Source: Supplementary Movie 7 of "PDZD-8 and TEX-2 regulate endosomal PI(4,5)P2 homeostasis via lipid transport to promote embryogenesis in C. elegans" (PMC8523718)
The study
The authors use one-cell C. elegans embryos to ask what four ER-anchored proteins with a lipid-harbouring SMP domain (PDZD-8, TEX-2, TMEM-24, ESYT-2) do for the distribution of the membrane lipid PI(4,5)P2 and of actomyosin proteins linked to it.

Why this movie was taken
To test the SMP domain of PDZD-8 in living embryos. All embryos express NMY-2::GFP (non-muscle myosin II), shown in inverted grey, so darker means more signal. All lack tex-2, tmem-24 and esyt-2. Four panels, left to right, differ in pdzd-8: WT (normal); KO (null deletion); ΔSMP (SMP domain deleted); L98W/I252W (two amino acids changed, designed to block lipid entry into the domain). Live spinning disc confocal, equatorial plane, one frame every 5 s; the printed clock runs 00:00 to 06:00 (min:s), matching the polarity establishment phase (0–6 min). Each panel is about 55.6 × 40.9 µm; no scale bar.

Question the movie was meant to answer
Does the distribution of NMY-2::GFP over time depend on which form of pdzd-8 the embryo carries, and if so, how?

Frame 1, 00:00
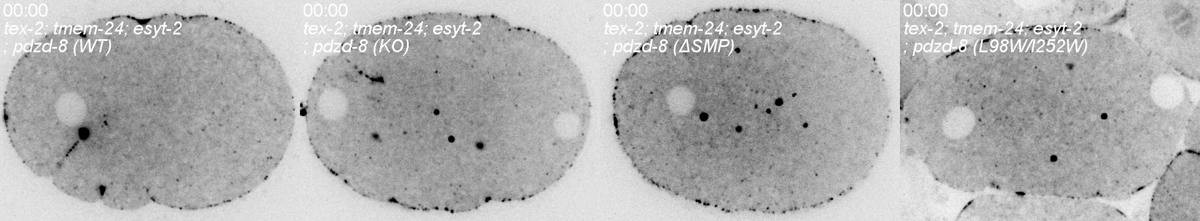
The system is the one-cell C. elegans embryo during polarity establishment. Beneath its plasma membrane lies a contractile actomyosin cortex, driven by non-muscle myosin II (NMY-2). Normally, a cue from the sperm centrosome weakens contractility at the future posterior, and cortical flow carries myosin foci toward the anterior. PI(4,5)P2 helps link actin regulators to membranes. SMP domains can carry lipids between membranes, so with tex-2, tmem-24 and esyt-2 missing, the four pdzd-8 alleles test whether PDZD-8 needs its lipid-binding domain to keep actomyosin in the right place.

The embryos are early in establishment: pale pronuclei, which exclude NMY-2::GFP, are still far apart in KO and L98W/I252W, and only one lies in this plane in WT and ΔSMP. NMY-2 foci dot the cortex, and shallow ingressions suggest it is contracting.

NMY-2 also forms compact bodies deep in the cytoplasm. ΔSMP has about seven of varied size, KO several and L98W/I252W at least two prominent ones, whereas WT has one large body near its pronucleus, close to a streak running toward the cortex, perhaps an infolding. The isolated bodies are probably actomyosin on internal membranes, although aggregates or cross-sections of infoldings are possible. One plane per embryo cannot yet rank the genotypes.

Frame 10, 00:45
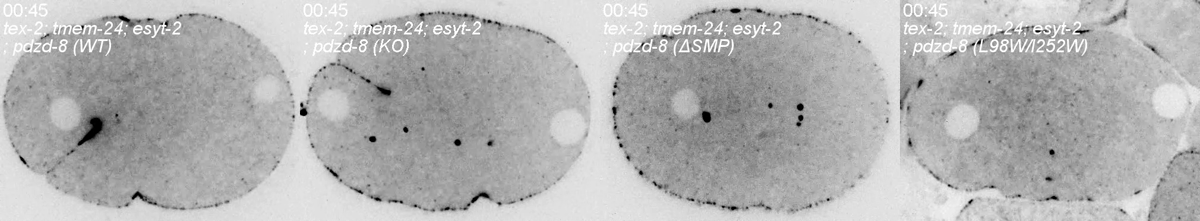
Cortical contractility is holding the surface in deep folds in WT and KO. In WT, the large NMY-2 body lengthens into a club whose beaded stalk becomes a continuous line to a notch in the cortex, so it is most likely the myosin-rich tip of an infolding. KO shows a similar line ending in a dense tip, so one of the KO bodies I counted earlier probably belongs to a fold. Part of this gain in continuity could be the fold settling into the focal plane.

What still separates the embryos is myosin with no visible link to the surface. KO keeps about four such bodies and ΔSMP about five, some rearranged into a cluster, while in L98W/I252W the initial bodies shrink or leave the plane, leaving two small ones. Their persistence in KO and ΔSMP makes brief cortical ruffles unlikely, though loss from one plane is not disassembly.

Ingressions also deepen in WT and KO. In KO, foci are sparser on the male-pronucleus side, as expected if anterior-directed flow is under way.

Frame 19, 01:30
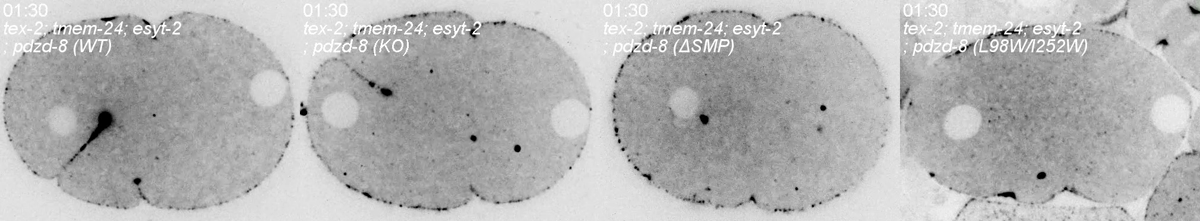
Cortical contraction is now deepening ingressions on opposite sides of the embryos, while the internal myosin turns over or moves through the plane. In WT, the two flanks indent and NMY-2 gathers into a dense point at the tip of one ingression. The large club keeps its line to the surface, which supports reading it as a fold. ΔSMP begins to indent too.

KO loses two of its four isolated bodies, and its fold thins to a broken, beaded line behind a dense tip, perhaps a fold resolving or tilting out of focus. In ΔSMP the far cluster dwindles to one clear body plus a faint one, but the body beside the pronucleus persists. In L98W/I252W, the small body nearer the cortex, already present at 00:45, doubles in area within about 5 s, too abruptly for steady assembly and more like moving further into the plane. It then persists while its deeper neighbour disappears.

The persistence I stressed earlier therefore holds only for some bodies, and in-plane counts still cannot rank the alleles.

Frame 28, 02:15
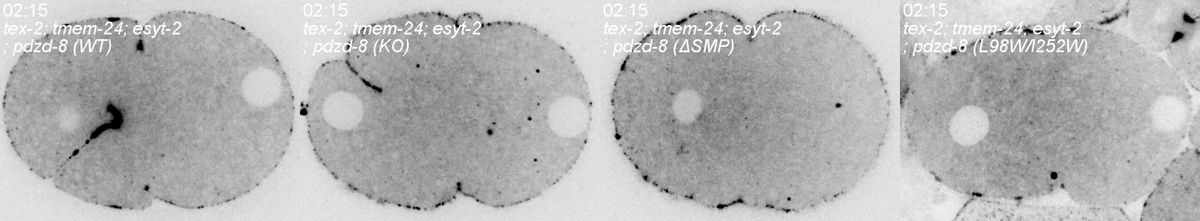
Cortical flow and the cytoplasmic flow that opposes it now appear to be carrying myosin in opposite directions. In KO, a flank ingression shifts away from the male pronucleus, while a deep NMY-2 body drifts about 3 µm toward it. Persistent bodies in ΔSMP and L98W/I252W drift the same way, as cargo of the posterior-directed interior flow known from this stage probably would. Opposed ingressions in WT, KO and ΔSMP now look like an early pseudocleavage furrow.

Lifetimes still vary. The ΔSMP body beside the pronucleus largely vanishes within about 5 s, so its earlier persistence was only temporary. In KO, one of the two prominent bodies breaks up or leaves the plane and several small ones appear, whereas the single L98W/I252W body stays compact throughout.

The KO fold becomes a continuous line again as its dense tip fades, so its earlier thinning was probably tilt, not resolution. The WT fold persists and its head bends into a hook, so long infoldings are not limited to KO.

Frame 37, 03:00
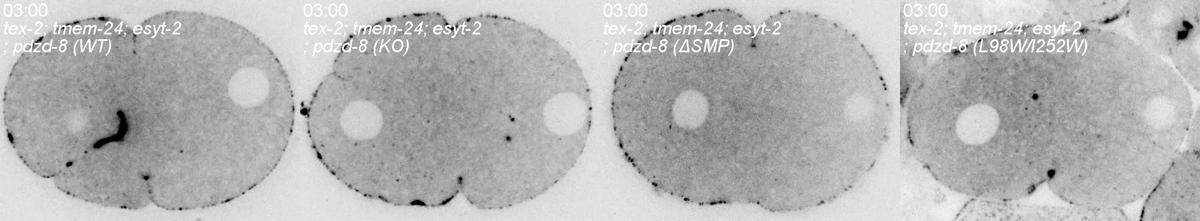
The cortex is gathering myosin into the pseudocleavage furrow while the interior flow continues. In WT, NMY-2 concentrates at the tip of one ingression. In L98W/I252W, the ingression deepens until its tip meets the body that lay just inside it; the two become one dense tip. I treated that body as isolated cargo, but it stays beside the furrow and was probably part of the ingression, linked outside this plane.

The KO fold regains a dense tip as its mouth widens and its line shortens, then line and tip vanish between 02:50 and 03:00, leaving a shallow notch. Retraction is plausible, with loss from the plane not excluded. WT keeps its hooked head, but its stalk thins into separate beads.

KO's main isolated body moves another 3 µm or so toward the male pronucleus, as the female pronucleus also advances. Most others disappear, and ΔSMP loses its prominent body, while L98W/I252W gains a deep one over about 15 s. Isolated bodies thus remain too changeable to rank alleles.

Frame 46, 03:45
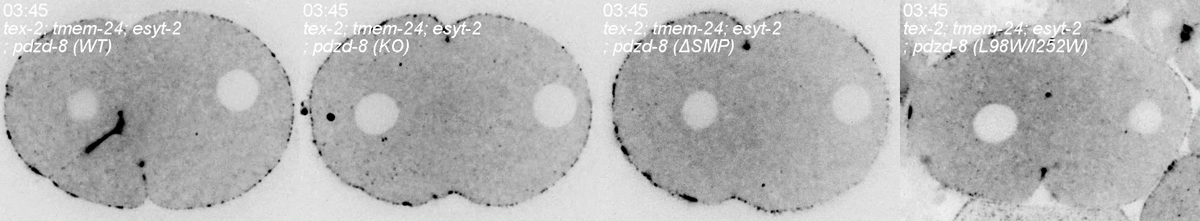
The cortex is tightening the pseudocleavage furrow while the two pronuclei begin to converge. In ΔSMP, beads of NMY-2 beneath one furrow notch consolidate within about 30 s into a single dense mass. It stays in line with the notch, so it is best read as a furrow tip like those that WT and L98W/I252W keep, not as an isolated body. KO's opposed flanks remain indented.

The deep L98W/I252W body moves roughly 2–3 µm toward the male pronucleus, nearly matching the female pronucleus, while the furrow tip shifts slightly the other way. This supports transport by interior flow. KO's two posterior bodies vanish, but a new one darkens between the anterior cortex and the female pronucleus and barely moves as that pronucleus departs; it is probably tethered, perhaps as a fold tip entering the plane, though local assembly is possible.

In WT, the fold's hooked head hardly moves and its stalk fades until no clear surface link remains, by tilting or pinching off. A body that looks isolated may therefore have begun as a fold, even with normal PDZD-8.

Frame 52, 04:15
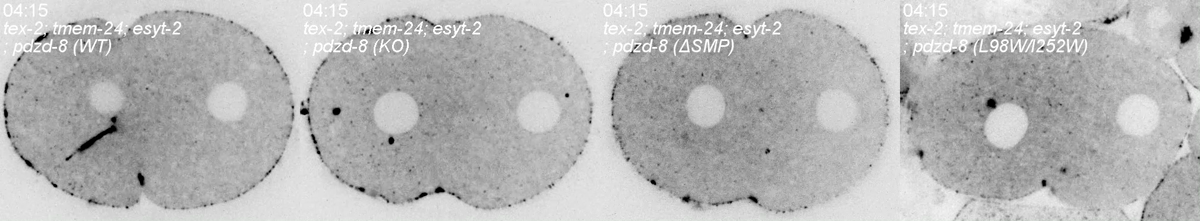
The pronuclei keep converging in all four embryos while pseudocleavage furrows begin to shorten. In WT and L98W/I252W, the dense furrow tip ends about 2 µm nearer the surface, suggesting early relaxation, though tilt is possible. ΔSMP's dense furrow tip likewise shrinks back toward its notch within 30 s as NMY-2 gathers at the opposite notch.

In WT, the fold's beaded stalk reappears and reaches almost to the cortex while its head shrinks. My suggestion that it might have pinched off is therefore unlikely; tilting explains the lost link better.

In L98W/I252W, a diffuse NMY-2 haze lingers beside the female pronucleus for about 15 s, then becomes a dense body within 5 s, most likely by entering focus, though rapid compaction is possible. A second, smaller body darkens just posterior to the furrow tip at 04:05 and is fading by 04:15. KO keeps its nearly stationary anterior body, supporting tethering, while another darkens beside the female pronucleus. Large internal bodies thus occur with the lipid-blocking allele too, but their number still fluctuates.

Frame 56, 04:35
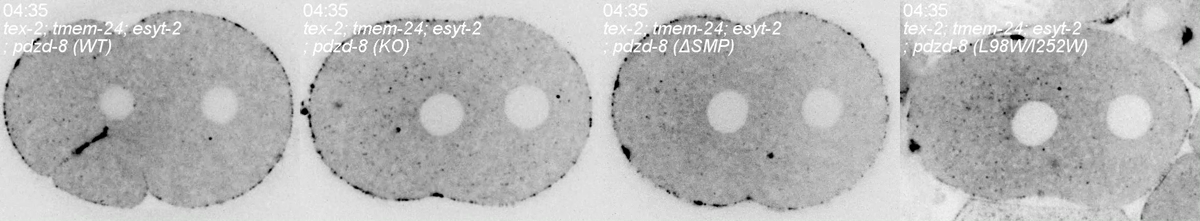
Microtubule motors are probably now pulling the female pronucleus. In KO it advances about 1 µm per 5 s, then more than 3 µm per 5 s after 04:25, leaving the NMY-2 body beside it behind. Flow alone should carry both, so dynein drawing it along the male pronucleus's microtubules fits better, as known for pronuclear meeting. The other female pronuclei advance less, about 2 µm in WT and 4–5 µm in ΔSMP and L98W/I252W.

Furrow relaxation continues, as the dense tips in WT and L98W/I252W fade by 04:30. The WT fold persists and shortens; its faint stalk now reaches a fresh cortical notch, supporting a surface-linked infolding.

In L98W/I252W, the perinuclear body becomes scattered particles within 5 s and is gone by 04:30, by breakup or leaving focus. KO's anterior body blurs in place, more like defocus. Dense patches form or enlarge on the cortex in ΔSMP and L98W/I252W, so myosin also clusters at the surface there.

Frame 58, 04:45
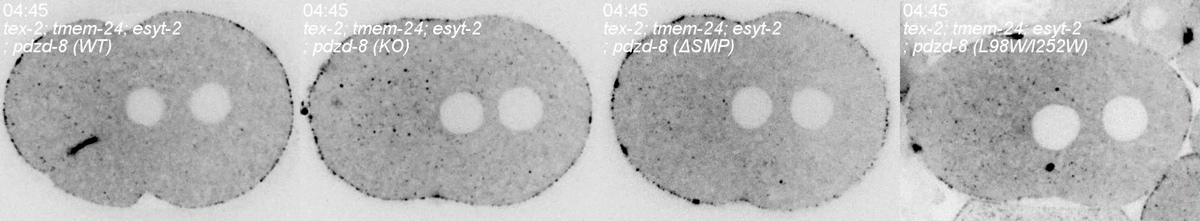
Microtubule motors are probably now pulling the female pronucleus in WT and ΔSMP too. It advances about 1.5 µm over the first 5 s, then about 3.5 µm in WT and 3 µm in ΔSMP over the next. KO, which sped up earlier, slows to just under 2 µm per 5 s as its pronuclei near each other. This staggered acceleration more likely reflects embryo timing than pdzd-8 allele.

In L98W/I252W, a faint haze on the former furrow side of the female pronucleus becomes a large, dense NMY-2 body within 5 s, then stays nearly still as the pronucleus moves on. It is probably not the perinuclear body lost earlier, which lay on the opposite side of the pronucleus, about 16 µm away. It lies within about 2 µm of the small body last seen beside the furrow at 04:15, so it may be that one returning to focus, perhaps as a tethered fold tip, though rapid compaction remains possible.

The WT fold's inner end retracts about 2–3 µm toward the cortex as its stalk fades, consistent with relaxation or tilting. ΔSMP's main interior body scatters and disappears, so large bodies still come and go.

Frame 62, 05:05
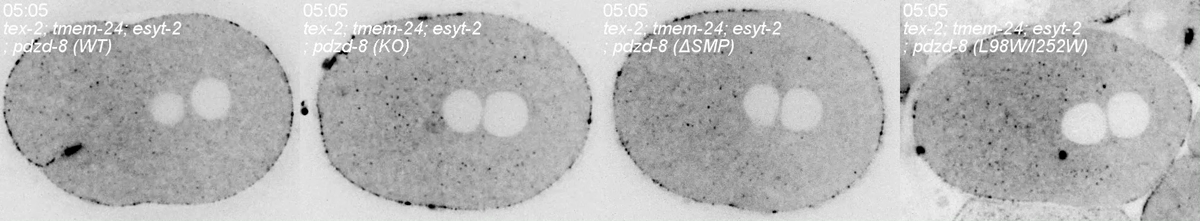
Microtubule-driven pronuclear migration is ending while the cortex relaxes. The female pronucleus reaches the male in KO, ΔSMP and L98W/I252W, where it advances about 5 µm; in KO and ΔSMP the male also moves 1–2.5 µm toward it. In WT, the female lurches about 3.5 µm in 5 s, then shrinks in this plane beside the male, probably slipping out of focus. WT's pseudocleavage furrow nearly flattens.

As the cortex lets go, fine NMY-2 puncta are multiplying in the anterior cytoplasm of all four embryos and now number roughly double those at 04:15. Since they rise with every allele, they probably belong to the normal cycle and not to the loss of PDZD-8 function.

The WT fold shortens from about 6 to 4 µm as its inner tip retracts steadily, and a beaded stalk again joins it to the cortex, favouring real retraction of a surface-linked infolding over tilting.

The L98W/I252W body stays dense but moves about 3 µm after the female pronucleus, mostly in the last 10 s. My tethered-fold reading is therefore weaker; drag or microtubule-linked transport is possible. KO gains a dense patch at the anterior cortex, while ΔSMP's patches shrink to finer foci.

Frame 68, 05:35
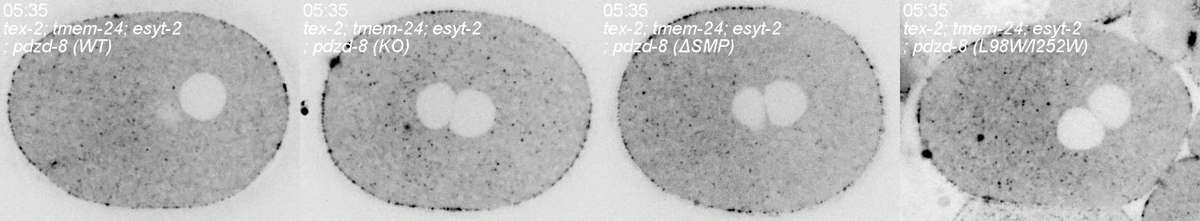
Dynein-driven centration of the joined pronuclei is probably now under way as the cortex finishes relaxing. The pair shifts anteriorly by about 5 µm in KO and 2–3 µm in ΔSMP. In L98W/I252W the male moves nearly 4 µm while the female barely advances, so the pair presses together and tilts, perhaps the start of rotation. WT's male shifts about 1.5 µm as the female fades from this plane.

The WT fold resolves almost completely: its inner tip retracts another 5–6 µm as NMY-2 dims to a speck near a smooth cortex. This strengthens the case for real retraction.

Large bodies still come and go elsewhere. In L98W/I252W, the body trailing the female pronucleus shrinks away over about 15 s, and a separate anterior haze becomes dense within 5 s, as if entering focus. In KO, a perinuclear haze condenses and stays just ahead of the advancing pronucleus. Dense patches at the anterior cortex persist throughout in KO and L98W/I252W, but ΔSMP lacks one, so surface patches do not simply follow loss of SMP function.

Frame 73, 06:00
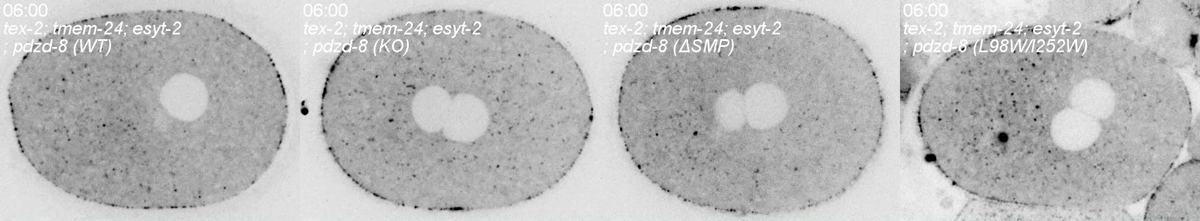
Centration of the joined pronuclei is continuing while the cortex completes its relaxation. ΔSMP's pair and WT's male move about 3.5 µm anteriorly, slowing after 05:45, whereas KO's pair, which centred earlier, almost stops. In L98W/I252W the male swings about 3 µm past a nearly stationary female, turning the pair roughly 20°. This supports rotation, which in these embryos aligns the (here unlabelled) centrosomes with the long axis, probably through dynein.

The last speck of the WT fold fades. KO's anterior patch flattens along the cortex and disperses, so it was not lasting; L98W/I252W's round, unchanging one bulges outward and may be a polar body. KO's perinuclear body vanishes within 5 s.

L98W/I252W's deep body travels steadily about 4 µm toward the pronuclei, blurring and then becoming dense, most likely by crossing focus. It is the only large interior body left. KO, which lacks PDZD-8 altogether, now shows none, so presence or absence in one plane at one moment says little about the strength of an allele.

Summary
NMY-2 drives a contractile cortex whose flow carries myosin toward the anterior, and PI(4,5)P2 normally helps link actomyosin to the membrane. From 00:00 to about 01:30 the cortex ruffled and indented. By 02:15 opposed ingressions suggested a pseudocleavage furrow in WT, KO and ΔSMP, with L98W/I252W deepening by 03:00. Some deep NMY-2 bodies drifted posteriorly, fitting the opposing interior flow. Furrows began shortening around 04:15. Female pronuclei sped up, probably pulled by dynein, first in KO (about 04:25), and met the males by about 05:05, though this is less clear in WT. The joined pronuclei then centred as the cortex smoothed, all but finished by 06:00.

Internal myosin took two forms. A long, surface-linked infolding dominated WT, retracting to the cortex by about 05:35, and appeared in KO until about 03:00. Compact bodies without a visible surface link came and went in KO, ΔSMP and L98W/I252W.

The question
Yes, as far as one embryo and one plane per allele can show. Away from the fold and the furrow tips, WT shows no large isolated NMY-2 body (about 0.5 µm² or more) in any frame. Such bodies appear in roughly 50 of 73 frames in KO, 30 in ΔSMP and 40 in L98W/I252W. They are most numerous at the start (four or five in KO, five or six in ΔSMP, three in L98W/I252W) and recur later, for example in KO at 04:15, ΔSMP at 04:30 and L98W/I252W at 04:15 and 06:00. Because WT lacks the other three proteins, PDZD-8 alone seems able to keep myosin from accumulating inside, and this probably needs its SMP domain and lipid entry into it. The paper's companion NMY-2 movie agrees: its full wild type has no such bodies, though it too has an early fold, while embryos lacking all four proteins, or only PDZD-8 and TEX-2, have them. Furrowing and pronuclear meeting looked broadly similar. The fluctuating counts cannot rank the three altered alleles, and PI(4,5)P2 and PDZD-8 protein levels are not shown, so an unstable mutant protein is not excluded.

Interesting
1. Small NMY-2 puncta increase in the anterior cytoplasm of all four embryos, roughly doubling between 04:15 and 05:05 as the cortex relaxes. The wild type of the companion movie gains them too, so they do not depend on the loss of PDZD-8. They could be myosin clusters released from the cortex or assembled in the cytoplasm. I am fairly sure of the increase, not of its source. Photoconverting cortical NMY-2 and following it inward would test this.

2. The isolated bodies are probably actomyosin on internal membranes. In the companion movie of embryos lacking all four proteins, several deep NMY-2 bodies carry the PI(4,5)P2 marker, though some do not. In mammalian cells PDZD8 sits at ER–late endosome contacts (PMC7371716) and can extract lipids (PMC7486383), so endosomes are good candidates. Cross-sections of infoldings remain possible, since the WT fold lost and regained its visible link. My confidence is moderate. Fast z-stacks with membrane, PI(4,5)P2 and endosome markers would show whether bodies connect to the surface.

3. A deep L98W/I252W body follows the female pronucleus around 05:05, and after it fades a separate one approaches the pair by 06:00, after interior flow should have weakened. They may be dragged or carried on microtubules. My confidence is low, because focus changes. Imaging microtubules with the bodies, and acutely inhibiting dynein or depolymerising microtubules, would test this.

